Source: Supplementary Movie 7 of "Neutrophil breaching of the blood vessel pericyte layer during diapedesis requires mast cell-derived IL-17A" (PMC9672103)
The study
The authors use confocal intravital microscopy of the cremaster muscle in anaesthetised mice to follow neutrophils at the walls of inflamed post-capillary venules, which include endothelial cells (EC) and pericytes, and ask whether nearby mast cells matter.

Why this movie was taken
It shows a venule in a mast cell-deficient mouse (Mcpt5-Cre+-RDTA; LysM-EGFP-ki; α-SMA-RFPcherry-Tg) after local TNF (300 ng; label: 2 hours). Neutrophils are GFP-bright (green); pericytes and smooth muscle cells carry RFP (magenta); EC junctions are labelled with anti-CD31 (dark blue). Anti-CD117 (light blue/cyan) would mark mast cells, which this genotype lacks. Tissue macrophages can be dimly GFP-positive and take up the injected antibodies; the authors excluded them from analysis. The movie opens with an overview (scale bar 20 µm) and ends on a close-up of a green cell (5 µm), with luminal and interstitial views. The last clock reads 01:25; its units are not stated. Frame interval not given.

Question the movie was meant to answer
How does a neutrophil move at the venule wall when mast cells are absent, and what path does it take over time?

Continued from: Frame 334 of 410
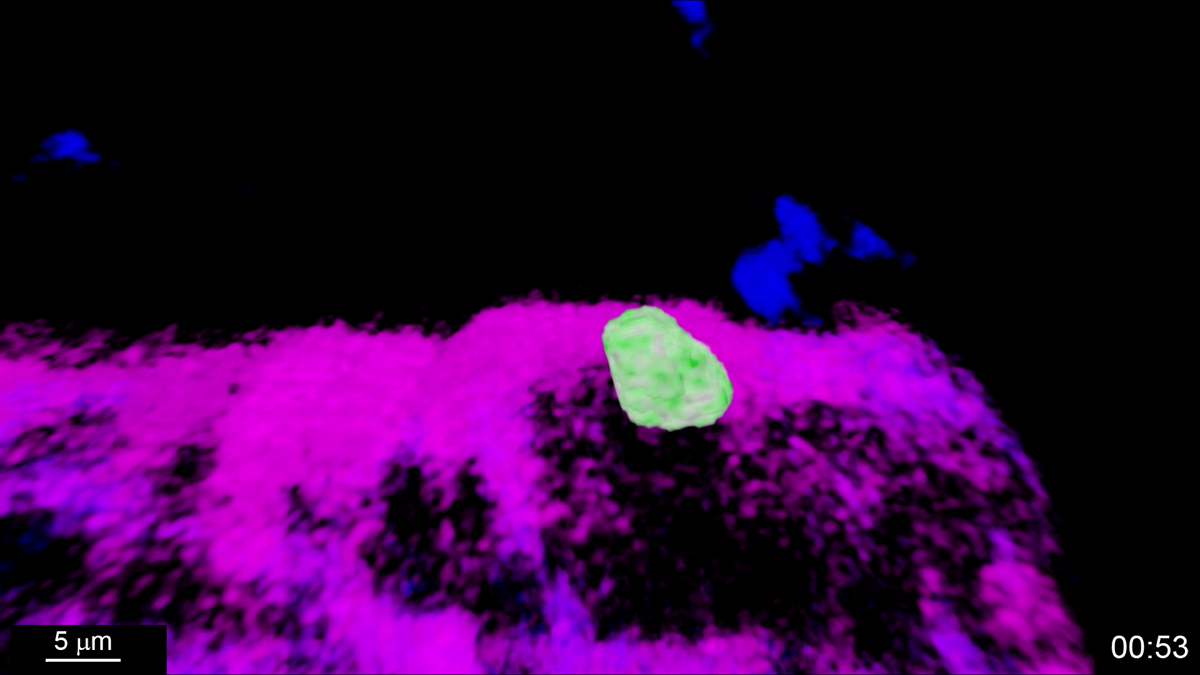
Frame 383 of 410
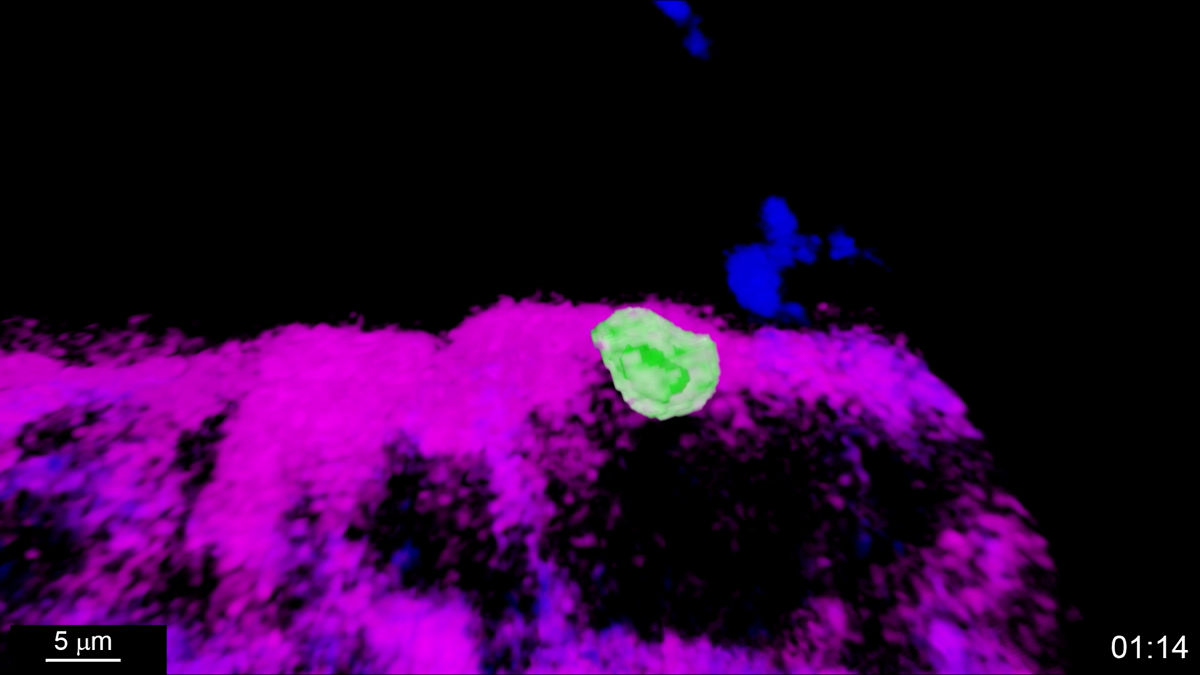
The neutrophil has stalled. From 00:53 to 01:14 it stays compact, about 8 µm across, between the dense pericyte band and the weakly labelled patch. Its small shifts are shared with the nearby CD31 fragments, so it is neither crawling nor leaving the wall. It shows no lasting front or tail, suggesting that it has lost the polarity that drove its crawl.

Its surface still moves: the outer side flattens slightly from about 00:58, and a sharper dent appears at 01:14. Strongly GFP-bright areas appear along that side at about 01:00 and again at 01:14, each for a single time point and without travel, so they are not signs of a crossing.

Prolonged holding beside pericytes fits a cell still kept within the wall. Blocking CXCL1, a chemokine made by pericytes and endothelium, leaves most sub-endothelial neutrophils stationary in TNF-stimulated cremaster venules (PMC6303217), so a missing mast cell signal that normally supports this guidance could explain the stall, but one cell cannot establish it. The patch's RFP fluctuates and shows no clear gap opening.

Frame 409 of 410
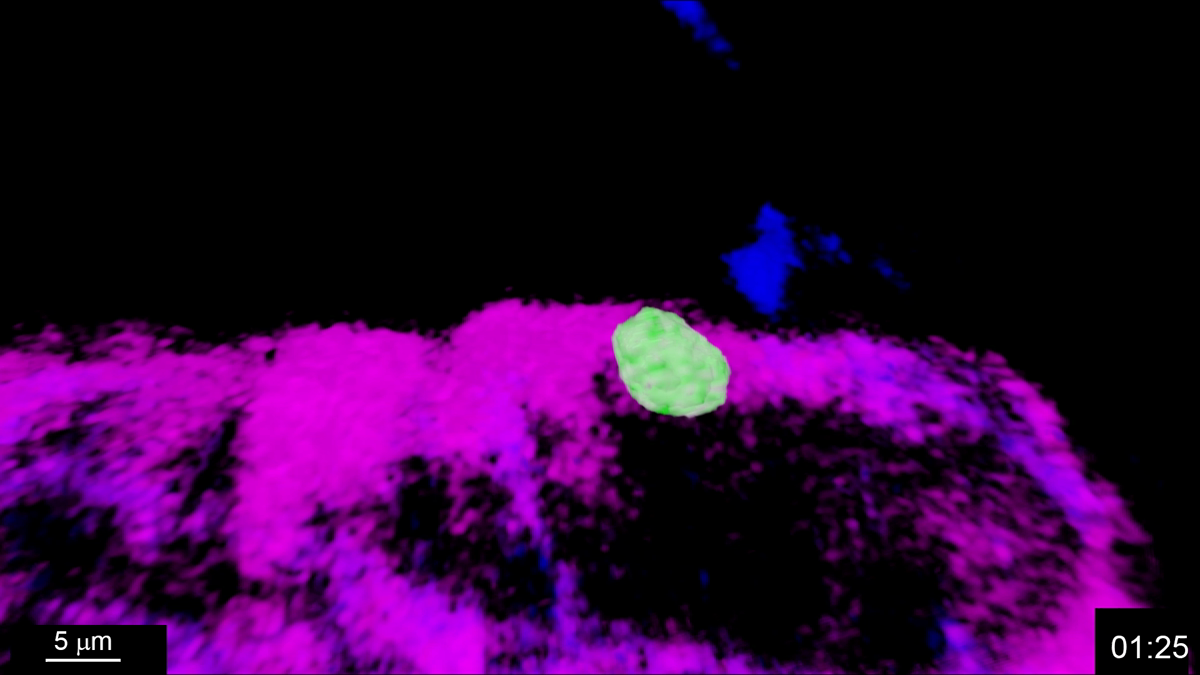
The neutrophil remains stalled but does not look inert. The dent on its outer side fills partly, deepens again at 01:18 to 01:19 and is nearly gone by 01:21. A small knob shows at one end at 01:23 to 01:24 before the cell settles into a smooth oval. These small changes suggest that its cortex is still active, but no lasting front or tail forms. Its net shift of about 1 µm is shared with the wall.

The recording therefore ends at 01:25 with the neutrophil still between the dense pericyte band and the weakly labelled patch. RFP in that patch brightens for a single time point at about 01:18 and fades again, so no gap is shown opening or closing.

With the clock in hours and minutes, the cell has spent over an hour at the wall after its probable endothelial crossing, the last 40 minutes without progress. Endothelial crossing apparently works without mast cells, while sub-endothelial guidance or pericyte breaching may falter. One possibility is that pericytes lacking mast cell cytokines present too little ICAM-1 and CXCL1; IL-17, for instance, raises CXCL1 in cultured pericytes and acts together with TNF (PMC6530229). Comparable cells in mice with mast cells would be needed to test this, and the layer remains inferred.

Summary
TNF-inflamed endothelium captures neutrophils, which then cross it and crawl beneath it until they find a way between pericytes. Here the venule is already crowded with neutrophils two hours after TNF, although mast cells are absent.

One neutrophil beside a CD31 junction probes with a small bulge at 00:05 to 00:07 and pauses at 00:08. By 00:11 it is bent in two around a narrow waist, and most of it has passed behind the CD31 layer, probably drawn through the junction; the authors label this transendothelial migration. Seen from the tissue side, the front and most of the rear are clear of CD31. By 00:12 the front has stretched about 6 µm and the rear comes free, giving a single polarised body about 18 µm long, which pulls in its tail by 00:15. During the labelled sub-endothelial crawl it makes little headway, pushing out and withdrawing a thin arm over the dense pericyte band and stretching out at 00:32. Between 00:34 and 00:44 it swells a lobe, loses it, thins under the band and gathers at the band's edge. It then stays compact, about 8 µm across, until 01:25. It flexes its surface but forms no lasting front, has probably lost its polarity and never visibly clears the wall.

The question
The movie answers most of it. The neutrophil crosses the endothelium outward, very probably (00:05–00:12; frames 110–239), moves a short way along pericytes, probes and shortens (00:12–00:44; frames 239–316), then stalls (to 01:25; frames 334–409). The clock runs in hours and minutes, so the stall lasts about 40 minutes. The cell's centre ends only about 13 µm from its position at 00:11, with no visible exit or return to blood.

Outward direction rests on the turn of the view at 00:11: parts overlaid with CD31 from the first side are clear of it from the other. In the authors' mast cell-bearing control (Supplementary Movie 3), a neutrophil goes from endothelial crossing to labelled pericyte crossing in about ten minutes and rises clear of the pericyte outline, which this cell never does. A neutrophil given anti-IL-17A (Supplementary Movie 9) also lingers at the wall, labelled sub-EC crawling past 1 h 40 min. This suggests that endothelial crossing can proceed without mast cells, while sub-endothelial progress or pericyte breaching falters. The defect is not absolute: in another recording of what appears to be this same venule (Supplementary Movie 6), the authors mark nine endothelial and seven pericyte crossing sites within 34 minutes. How far this cell got into the pericyte layer at 00:44 is unclear, and single cells cannot show that mast cell loss caused the stall.

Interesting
1. Neutrophils gather in touching clusters beside nearly bare wall and crowd the side-branch mouth (frames 35, 65). The clustering is clear; its cause is not. Local adhesion molecules, disturbed flow or neutrophil LTB4 could produce it without mast cells. Map ICAM-1 and flow, and block the LTB4 receptor BLT1.

2. The neutrophil appears to cross where CD31 strands meet, remaining bent in two with a narrow waist (frames 169, 215) and freeing its rear only after the front has advanced (frames 236–239). This may be a favoured multicellular exit point with a tight pore. I am moderately sure of the constriction, less of the pore. Image VE-cadherin and luminal plasma dye at higher resolution, and compare many crossings with random junction positions.

3. The stalled neutrophil rounds up but still dents and refills its surface (01:14–01:21). It could be viable yet lacking directional cues, as when CXCL1 blockade leaves sub-endothelial neutrophils stationary and some return to the blood (PMC6303217), although loss of fitness or phototoxicity is possible; confidence is low. Combine viability and actin reporters with mast cell-sufficient controls, then supply IL-17A or CXCL1 locally and see whether polarity returns.

